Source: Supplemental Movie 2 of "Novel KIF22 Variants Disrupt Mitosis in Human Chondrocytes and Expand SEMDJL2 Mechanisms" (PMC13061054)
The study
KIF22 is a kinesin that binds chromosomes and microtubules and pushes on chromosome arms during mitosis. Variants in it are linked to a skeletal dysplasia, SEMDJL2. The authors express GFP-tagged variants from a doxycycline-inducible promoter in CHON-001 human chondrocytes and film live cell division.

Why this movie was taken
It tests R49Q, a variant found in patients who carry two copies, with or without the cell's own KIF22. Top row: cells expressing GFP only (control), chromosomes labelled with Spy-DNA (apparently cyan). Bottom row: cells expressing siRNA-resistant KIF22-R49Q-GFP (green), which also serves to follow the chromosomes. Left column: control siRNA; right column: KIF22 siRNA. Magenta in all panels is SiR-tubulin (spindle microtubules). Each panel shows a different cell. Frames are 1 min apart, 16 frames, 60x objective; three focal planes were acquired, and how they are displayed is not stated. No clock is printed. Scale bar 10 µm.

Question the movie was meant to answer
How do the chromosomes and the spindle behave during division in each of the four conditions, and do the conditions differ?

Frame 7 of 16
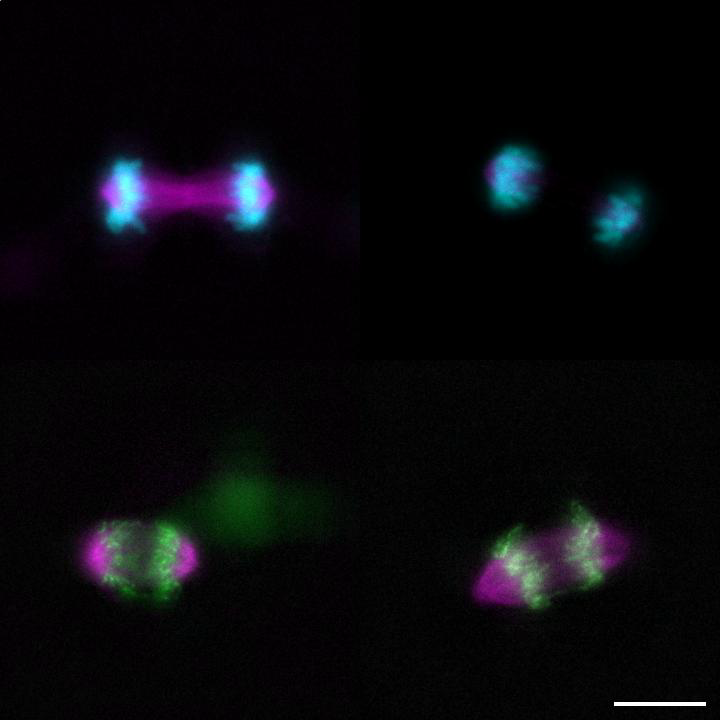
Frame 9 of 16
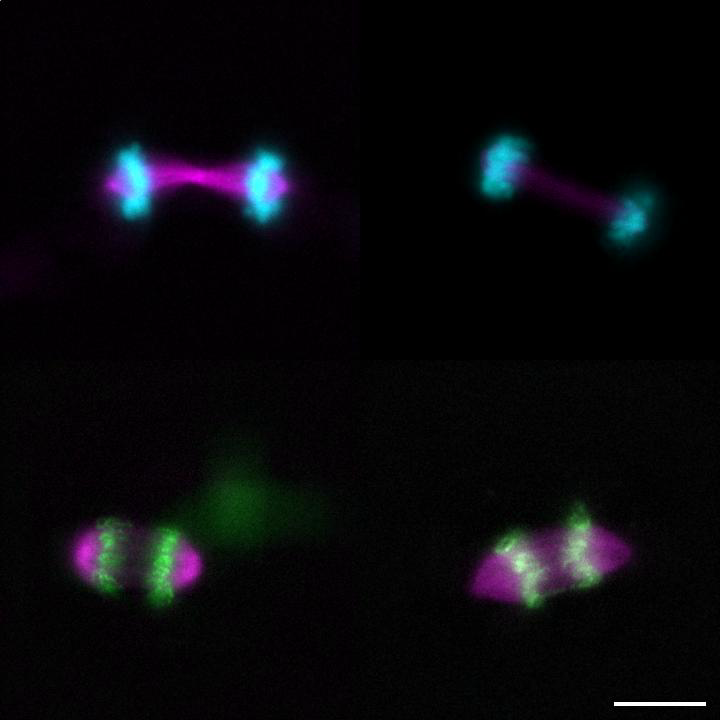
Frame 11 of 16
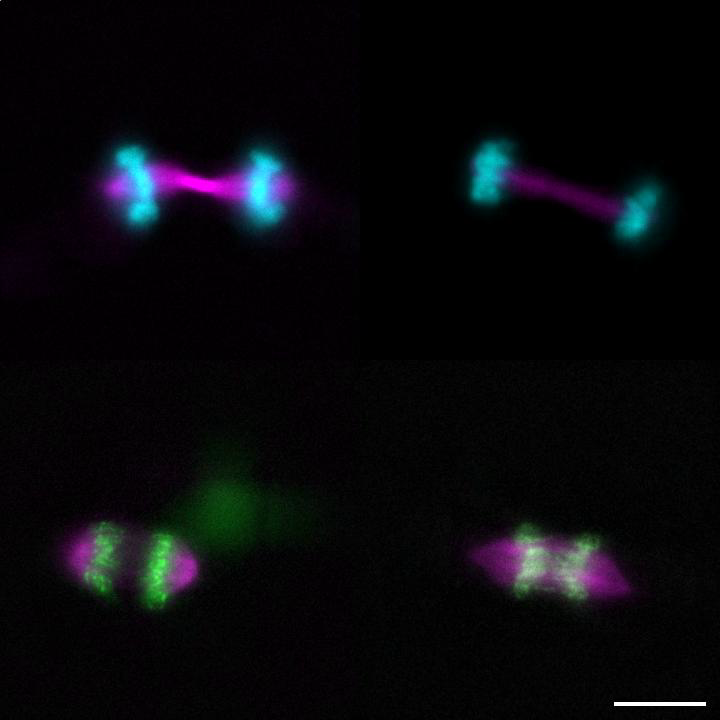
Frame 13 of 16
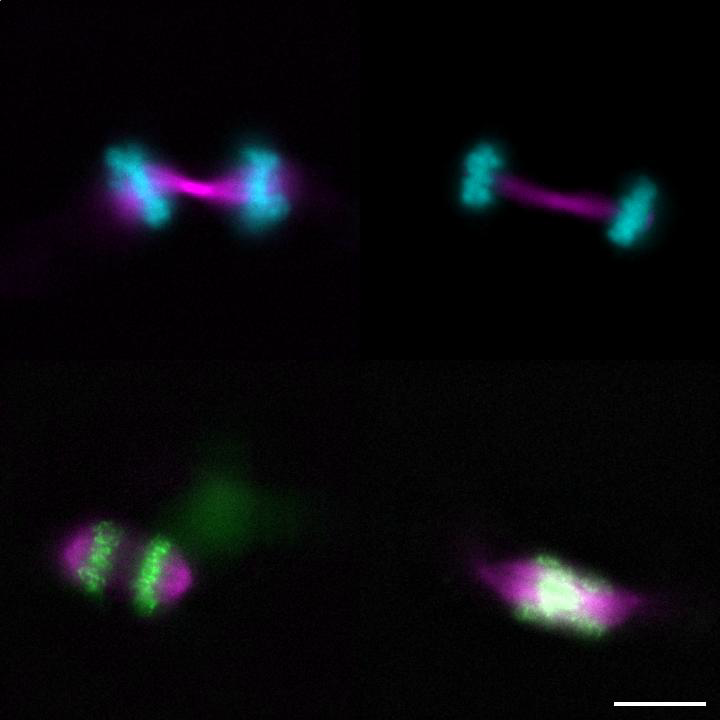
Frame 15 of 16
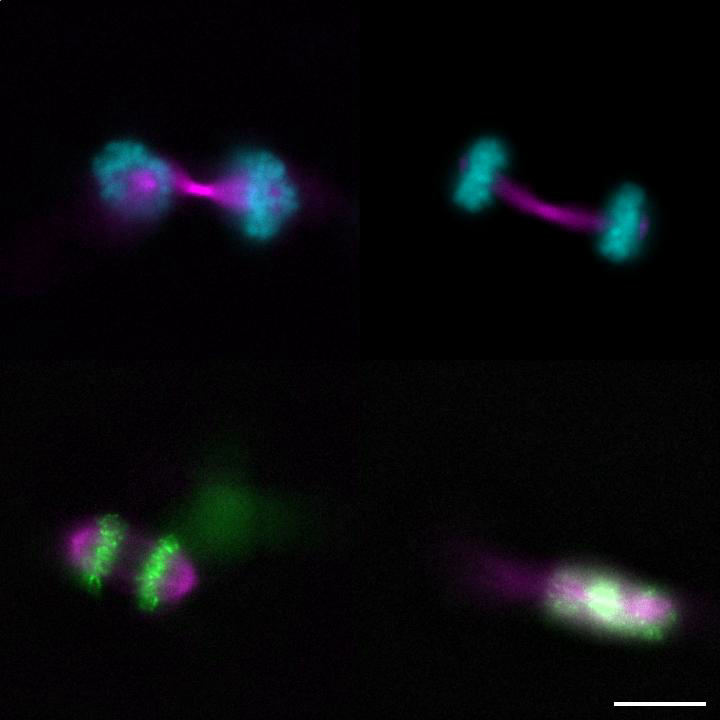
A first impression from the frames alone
R49Q sets stall at a fixed spacing even with endogenous KIF22 present. Seen: the sets part, reach about 6-7 µm by frames 8-9 and stay there to frame 16, about 4-4.5 µm from poles throughout; nearly all separation comes from spindle elongation. Established: normal anaphase shortens pole-to-chromosome distance, as in the GFP control. Inference: R49Q does not need loss of the endogenous motor to disturb anaphase in this overexpression setting. This is notable because the variant is found in patients with two copies, so one might have expected the normal protein to mask it. Expression level may decide the outcome.

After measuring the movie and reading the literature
R49Q limits chromosome separation despite normal KIF22
In the one filmed cell that makes extra R49Q motor alongside its own KIF22, the two chromosome sets part to about 6.5 µm and stay there; the paper already reports a milder version of this effect in 22 cells, and the filmed cell is more extreme than any of the points it plots.

Dose and cause were not tested here: there is no knock-in, no titration and no per-cell plot of R49Q level, and the movies hold one cell of this condition.

What is seen, in 1 of 1 R49Q cell that keeps its own KIF22: the chromosome sets part between frames 5 and 8 and then hold 6.1-6.6 µm apart to the last frame (centroids agree). The poles move from 8.0 to 14.7 µm apart. Each set stays about 4 µm from its pole, coming closer by only 0.6 µm. In 4 of 4 segregating cells (two GFP, two WT-GFP) it comes closer by 1.8-4.9 µm.

Several measurements speak against reading this as a special stall distance. One of the two WT-GFP cells ends as far from its poles as it began (5.0 and 4.9 µm), and by another method the other stands about 4 µm away. The R49Q cell also starts with an unusually short spindle. A short start alone does not prevent separation: the second WT-GFP cell starts at 10.2 µm and reaches 14.1. Neither tilt nor scale changes the ratio of separation to spindle length, 0.45 here against 0.60 from the group means.

The inference, that R49Q need not lack the endogenous motor to disturb anaphase under overexpression, is supported by the paper's own data. The authors report, with the word 'surprisingly', 11.4 µm in 22 R49Q cells against 14.3 in 21 GFP cells, falling to 8.9 in 23 cells after KIF22 siRNA. They show this same cell in Figure 4A and discuss unaffected carriers. WT-GFP at a similar mean level averages 14.8 µm, against excess motor as the whole cause. That residual motor activity is responsible remains inferred. In monopolar cells R49Q pushes less once KIF22 is depleted (2.6 against 3.0 µm) yet segregation gets worse, so the link is not simple. The nearest other paper, on hotspot variants in HeLa cells, found the same kind of dominant effect and a dependence on expression level (PMC9302971).

What remains is a caution. By the authors' peak method this cell reaches 6.6 µm at most, below the lowest plotted point I can read for its group, about 7.9 µm, and it holds where the group mean later falls. The movie makes R49Q look nearly as damaging with the normal motor (6.6 µm) as without it (7.4 µm); the population says it is milder. I cannot tell whether the cell was left out of the plot or measured on other focal planes. The missing midzone by frame 16 is one atypical cell. The finding is real, already reported and plotted, and of low further interest.

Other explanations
1. High dose in this cell (about 40% as contributor). For: in HeLa, separation at 7 min falls with KIF22-GFP level (Spearman -0.62). Against as a full account: WT-GFP at a similar mean level separates. Cannot be tested here: display scaling unknown.
2. Short or atypical spindle (about 45% as contributor). For: 8.0 µm at frame 1 against a group mean of about 11 µm at onset. Against as sole cause: a WT-GFP cell starting at 10.2 µm reaches 14.1 µm, and separation/spindle is 0.45 here against 0.60 from the group means (11.4/18.9).
3. Tilt (about 20% as contributor). For: left set fainter in frames 8-13. Against: does not change the ratio.
4. Panel scale error (about 5%). Fig 4A with its own bar gives about 6.0-6.4 µm for this cell; the ratio is scale-free.
5. Slow mitotic exit or light damage (about 15%). For: midzone/pole tubulin 0.17-0.31 from frame 8, no furrow by frame 16. Against: the media-2 WT cell was also at only 0.17-0.35 in frames 8-9 before rising to 0.66, so low values early on are ordinary. One cell.

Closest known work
PMC13061054 (opened): the source; same effect, same cell.

PMC9302971, Thompson 2022 (opened passages): nearest other paper. Hotspot variants act in HeLa with endogenous KIF22 present; sets part, then reverse or stay central; severity follows GFP level; arm movement and pole separation are reduced but k-fibre shortening is not. Differs: other variants and cells, no R49Q.

PMC11233920, Kawaue 2024 (opened passages): P143L in mouse ATDC5 cells disturbs spindles; warns that overexpression over wild type cannot separate dominant-negative from excess-protein effects. No R49Q in what I read.

Dubail 2024 (R49Q in patients) was not found in two searches; known only through the source.

Left as new: only that the filmed cell lies outside its plotted group, and the pole-to-set trace of one cell.

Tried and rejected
Centroid and peak separation (agree). Three tubulin thresholds and a half-maximum for poles; late control frames vary by 3 µm or more in some cells and were not used alone. Tubulin peak as pole: fails once the midzone brightens. Media-4 R149Q pole values in frames 12-14 jump from 15 to 7 µm and are a measuring failure. Noise correlation: no sign of rescaling, weak test. GFP level between panels: rejected, display scaling unknown. Absence of net first-to-last shortening as the distinctive mark: rejected after the second WT cell showed the same.

